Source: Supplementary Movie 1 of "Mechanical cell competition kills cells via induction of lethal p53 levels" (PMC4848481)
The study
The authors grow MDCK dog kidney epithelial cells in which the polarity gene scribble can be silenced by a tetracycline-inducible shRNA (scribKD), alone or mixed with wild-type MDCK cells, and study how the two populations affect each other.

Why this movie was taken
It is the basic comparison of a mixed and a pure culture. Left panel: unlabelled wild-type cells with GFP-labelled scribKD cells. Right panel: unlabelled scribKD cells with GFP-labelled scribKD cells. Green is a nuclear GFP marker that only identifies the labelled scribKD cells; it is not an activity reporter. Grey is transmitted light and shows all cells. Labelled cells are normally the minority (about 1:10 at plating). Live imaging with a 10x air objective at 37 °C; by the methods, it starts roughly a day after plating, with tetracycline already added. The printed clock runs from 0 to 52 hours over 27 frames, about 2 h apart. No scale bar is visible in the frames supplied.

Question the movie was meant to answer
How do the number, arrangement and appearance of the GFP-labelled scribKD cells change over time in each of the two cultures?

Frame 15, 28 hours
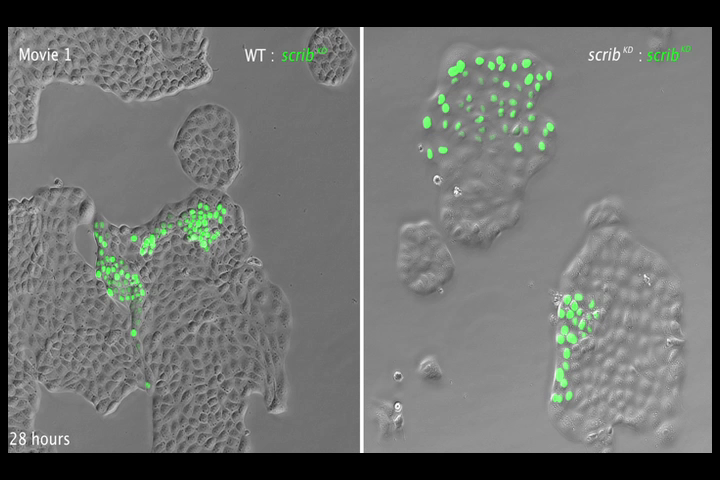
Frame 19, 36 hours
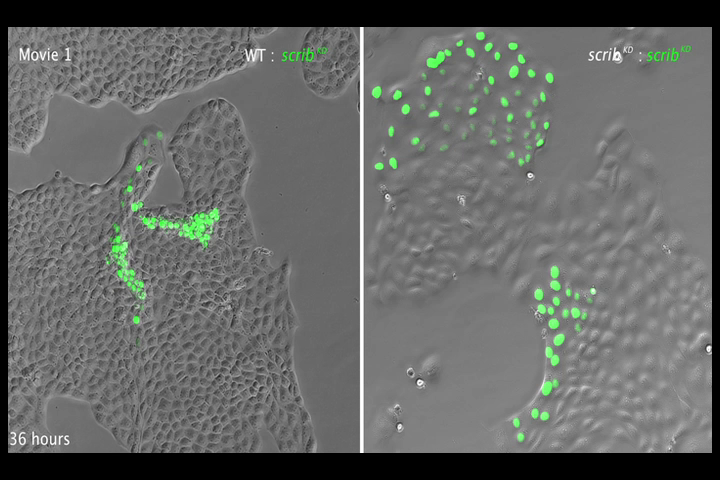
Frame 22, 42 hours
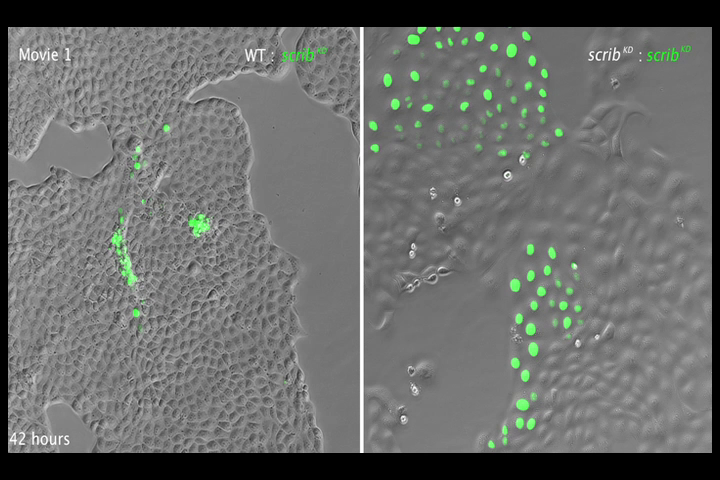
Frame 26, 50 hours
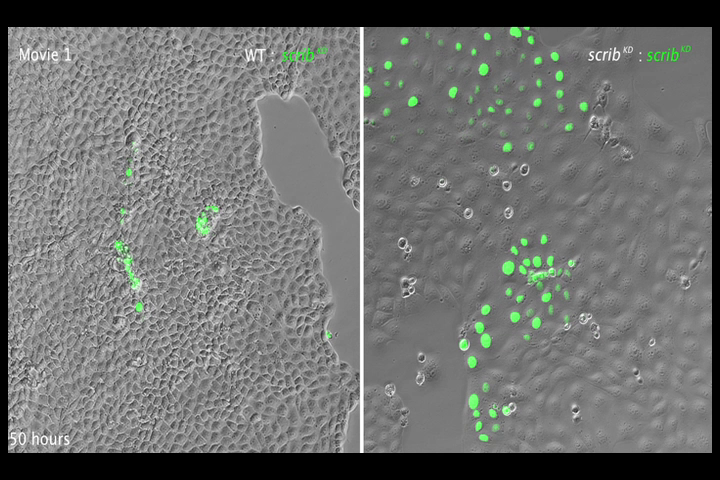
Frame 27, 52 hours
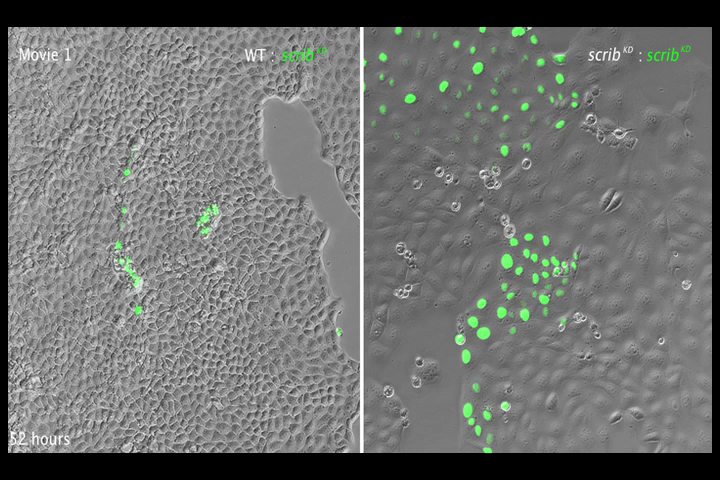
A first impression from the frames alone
Group detachment of a strand, not cell-by-cell death. The file's cells are lost together within one 2 h step and leave only granules. Elsewhere in the movie rounded scribKD bodies stay in place for many hours, including a GFP-positive one in the pure culture from 36 h onward. If the file's cells had died one by one in place, residues and staggered times would be expected. I infer that a mechanically coupled strand may have peeled off or been squeezed out as a unit. Single-cell apoptosis and extrusion are the usual route in crowded epithelia, so group shedding would be a distinct mode of elimination.

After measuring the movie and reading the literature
Dying strand cleared in one two-hour step
One file of crowded scribble-depleted cells does vanish between two frames, but fragments and gaps were already present, another clump shrank in the same interval and the picture brightness jumped at that moment, so ordinary piecemeal death and shedding is more likely than a living strand peeling off, although frames two hours apart cannot prove it.

In mixed culture, scribKD cells are squeezed by wild-type neighbours into thin files and tight clusters, and then disappear. The first reader noticed that one file vanishes between 40 and 42 h and proposed that it detached as a unit. The decisive tests (caspase reporter, z-stacks, minute-scale imaging) are not in the paper's movies, so mechanism stays untested.

The disappearance is real, in one file of one movie. Its GFP area drops from 294 to 4 pixels in one step and its end cluster halves. Whole-panel GFP falls 47%, against at most 12% in any other step of that panel.

The reasons for calling it a detached strand are weak. Residue, which the reader said was missing, is visible: from 36 h dark granules and GFP fragments line the file, and gaps open at 38-40 h. The cluster was already shrinking, and a separate left strip lost 28% of its area in the same step. A single strand peeling off would not explain that. Against my reading, about 85% of the file's earlier area was still there one frame before, and nuclear counts are too noisy to prove staggered loss.

The moment is also optically odd. The left panel brightens by 19%, the largest step in nine panels measured, with an uneven change in illumination. A medium change could have rinsed away loose dead cells: the Methods give changes every 2-3 days. But by that schedule the next was due from about 44 h, some debris stayed put, and the right panel did not brighten. Movie 8 also brightens when GFP bodies are lost, so display scaling is an equal candidate. A missing time interval is unlikely: sheet edges advance continuously and the paper's stills keep a constant 2 h offset from the movie clock.

Two comparable files could be followed elsewhere. The Movie 8 control file dies piecemeal over about 16 h, leaving granules, and the Movie 2 file thins gradually: 0 of 2 go in one step. Movies 7, 12 and 13 were not examined closely enough to count.

The paper already states that these cells are lost by death and delamination, citing this movie; its stills skip the step. Clustered apoptosis in lines is known in fly epidermis (PMC11472926). I therefore regard the sudden loss as most likely the end of piecemeal death and extrusion, sampled every 2 h. Group extrusion or synchronous death remains possible; a caspase reporter, a medium-change log and collection of floating cells would decide.

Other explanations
1. Mechanically coupled live strand peeling off or squeezed out as a unit (about 8%). For: about 85% of the file goes in one step and wild-type cells occupy the site in the next frame. Against: gaps and fragments beforehand, residues after, the separate left strip also lost area, no floating strand seen, 0 of 2 comparable files repeat it. Untested: viability, junctions, z-position. 
2. Clustered or near-synchronous apoptosis without a mechanical strand (about 17%). For: near-simultaneous loss in file and cluster. Against: earlier decline of the cluster and fragments in the file; no caspase marker; 2 h sampling cannot resolve synchrony. 
3. Pure imaging artefact: gain, focus, splice or missing time (about 5%). For: brightness step. Against: other cells in the panel keep their GFP, wild-type cells stay sharp, bare-area closure is continuous; Supplementary Fig. 1a's 28 h still matches movie frame 14 (stamped 26 h) and its 54 h still resembles frame 27 (stamped 52 h), a constant 2 h offset judged by eye.

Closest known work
PMC4848481 (source, opened): same cells and movie; death plus delamination/extrusion of compacted scribKD cells; single versus grouped loss not analysed in the passages read. 
PMC11472926 (opened in passages), the nearest other paper: Drosophila larval epidermal cells switch from isolated to clustered apoptosis, with lines or clusters sometimes above 10 cells. Same: neighbours in a line lost together. Differs: developmental fly tissue, apoptosis, no mechanical peeling, not scribKD. 
PMC4914932 and PMC7078805 (abstracts only): YAP-active MDCK cells extruded apically among normal MDCK cells. 
Source ref. 23 was not found in the searches. What would be left as new, live group shedding of a scribKD file, is not shown.

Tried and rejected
A fixed 'file' box missed the file after frame 17 and was replaced. Nuclear peak counts as proof of staggered loss: dropped, because the same box gave 6 peaks at frames 15-16. Hidden time gap: rejected from bare-area pace and constant label offset. GFP gain drop: rejected as overlay saturation. 'No residues': rejected. A wash removing all loose material: not supported, some bodies persist. Searches for collective or clustered extrusion returned no MDCK group-shedding paper.

